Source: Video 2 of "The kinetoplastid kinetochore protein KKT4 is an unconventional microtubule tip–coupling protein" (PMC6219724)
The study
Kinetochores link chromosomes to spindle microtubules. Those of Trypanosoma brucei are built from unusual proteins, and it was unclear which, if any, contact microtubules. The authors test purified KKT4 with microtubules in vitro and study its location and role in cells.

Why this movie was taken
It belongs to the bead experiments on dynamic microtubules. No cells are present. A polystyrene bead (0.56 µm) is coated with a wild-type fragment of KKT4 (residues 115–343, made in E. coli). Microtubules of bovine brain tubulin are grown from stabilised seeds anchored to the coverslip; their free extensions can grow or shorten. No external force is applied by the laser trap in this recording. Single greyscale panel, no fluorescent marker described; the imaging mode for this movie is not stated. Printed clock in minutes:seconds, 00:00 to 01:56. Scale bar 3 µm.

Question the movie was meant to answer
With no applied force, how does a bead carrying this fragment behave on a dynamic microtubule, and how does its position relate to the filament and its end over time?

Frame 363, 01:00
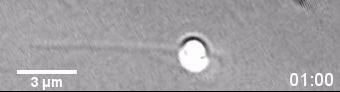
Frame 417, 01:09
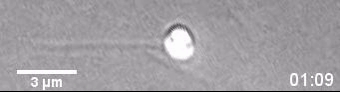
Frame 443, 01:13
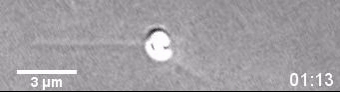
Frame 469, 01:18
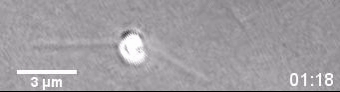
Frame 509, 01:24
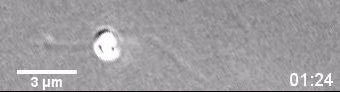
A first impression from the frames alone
The KKT4 bead switches from two-way wandering on the lattice to a long one-way run once the shortening end reaches it. Seen: filament lies on both sides of the bead early on and the bead reverses repeatedly. The free arm then shortens to a stub by 01:00 and is gone by 01:06. From there the bead travels roughly 6 to 7 µm toward the fixed end, the filament ahead shortens, and no straight filament is left behind. Established: no motor, ATP-driven partner or trap load is described, so the run must be powered by tubulin loss or thermal motion. Inference: this fragment alone may couple cargo to a depolymerising end, which is a core kinetochore function in an organism with unconventional kinetochore proteins. The hidden contact leaves rebinding and pushing by curling protofilaments unresolved.

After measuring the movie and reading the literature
Kinetochore-protein bead rides a shrinking microtubule end
In this one recording, a bead coated with a trypanosome kinetochore protein fragment wanders back and forth on a microtubule until the shrinking end reaches it, and is then carried steadily toward the anchored end, as the authors themselves report.

What could not be tested comes first: this is one bead and one event (1 of 1), with no unloaded bare-bead control and the contact hidden under the bead. The event is nonetheless real, and it is the one the movie was published to show.

The bead carries residues 115-343 of KKT4. For 53 s it wanders both ways on a filament extending well past it; 3 s displacements range from -1.16 to +1.28 µm. The free end then retreats to the bead at about 0.36 µm/s. From about 67 to 92 s the bead moves 5.6 µm toward the seed at 0.23 µm/s; no earlier 25 s window carried it more than 1.9 µm that way. Resampling its earlier steps reaches such a distance in at most 0.2% of runs. Signal behind it drops to background, while the filament ahead stays visible. Fixed filaments shift by no more than 0.25 px, so drift is excluded.

Some measurements do not fit a simple switch. The bead waits about 7 s after the end arrives, with less wandering than before; it pauses at 79-82 s; and it leaves steady motion near 92 s, not at frame 595. It then steps about 1 µm and wanders on what is probably the stabilised seed, though the bead's halo partly confounds that reading.

That the fragment alone couples cargo to a shortening end is supported, and is the authors' own conclusion. They report 11 of 13 unloaded beads tracking, citing this video; 2 of 13 did not. Fig 5B prints frames of the event with cartoons of diffusion and then tip tracking, and the legend says the same. Fig 5C supplies the load test the reader proposed. Video 1 supplies labelled tubulin ending at a moving KKT4 particle, 1 of 1 movie opened. Fig 4 and Fig S2 compare friction and rupture for mutant and Ndc80 beads, but mutant tracking without load is not shown.

Mechanism is untested: biased diffusion and pushing by curling protofilaments both fit. The end retreats about a third slower once coupled. PMC5940359 uses such slowing to separate models, and PMC6459870 reports it for Ndc80 beads, adding that bead tip-tracking is not unique to kinetochore proteins. One event cannot establish it for KKT4.

Verdict: seen as described, correctly interpreted and already in the source paper. The wait, the slower retreat and the wandering on the seed are unreported in what was read, rest on one bead and are of a known kind.

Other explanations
1. Free diffusion without coupling: about 1%. Of four block bootstraps of the earlier steps, 0 to 0.2% reach -5.6 µm; a pure random walk 0.035%; a confined model never beyond -2.8 µm in 4,000 runs. The bootstraps carry along the small earlier seedward drift.
2. Stage drift: excluded, shifts at most 0.25 px. Fluid flow on the bead alone: about 1%; the bead reversed freely just before.
3. Moving wall, the receding end merely confining and pushing a diffusing bead: about 25% as the mechanism of this event, a sub-case of the tip-driven explanation and not a competitor to it. Fig 5C shows that similar beads bear load away from the seed; this bead was not loaded.
4. Nonspecific stickiness of streptavidin, antibody or bead: about 2%. Charge-reversal mutant beads slide more easily and rupture at lower force (Fig 4; Fig S2), but mutant tip tracking without load is not shown, and no uncoated-bead control was found.
5. Unseen intact lattice behind the bead: about 2%. The same measurement sees free lattice before 53 s and the diagonal filament during the run; it cannot see within about 1 µm of the bead centre.

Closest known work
PMC6219724 (source, opened): same event, same interpretation; nothing of the main finding is left as new.
Nearest other paper opened: PMC6459870 (passages). Ndc80-coated beads track dynamic ends; this is not unique even among microtubule binders with no kinetochore role; depolymerisation of bead-coupled ends is slower than of free ends. Same behaviour and same slowing, different protein.
PMC5940359 (passages): multivalent NDC80 follows shortening ends and carries glass beads; slowed depolymerisation is used to separate forced motion from biased diffusion.
PMC8443799 (passages): KKT4 structure; cites the 2018 tip tracking, no new bead movie seen in those passages.
PMC9799970 (search result only): working strokes of curling protofilaments.
Left as new: only a wait of about 7 s and a slower retreat in 1 of 1 KKT4 bead, not established.
Asbury 2006 and Powers 2009, cited by the source, not opened.

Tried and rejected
Drift, repeated frames: rejected. Tip position before 52 s: threshold-dependent, not used. Slower retreat after contact: not claimed, n = 1. Reduced wandering at 60-67 s: P about 0.01, chosen after the fact, not claimed. Two-sided lattice on the seed at the end: suggestive, partly halo (slope 0.32). First bootstrap (SD 1.5 µm) ignored confinement, so it was repeated with other block lengths and models.

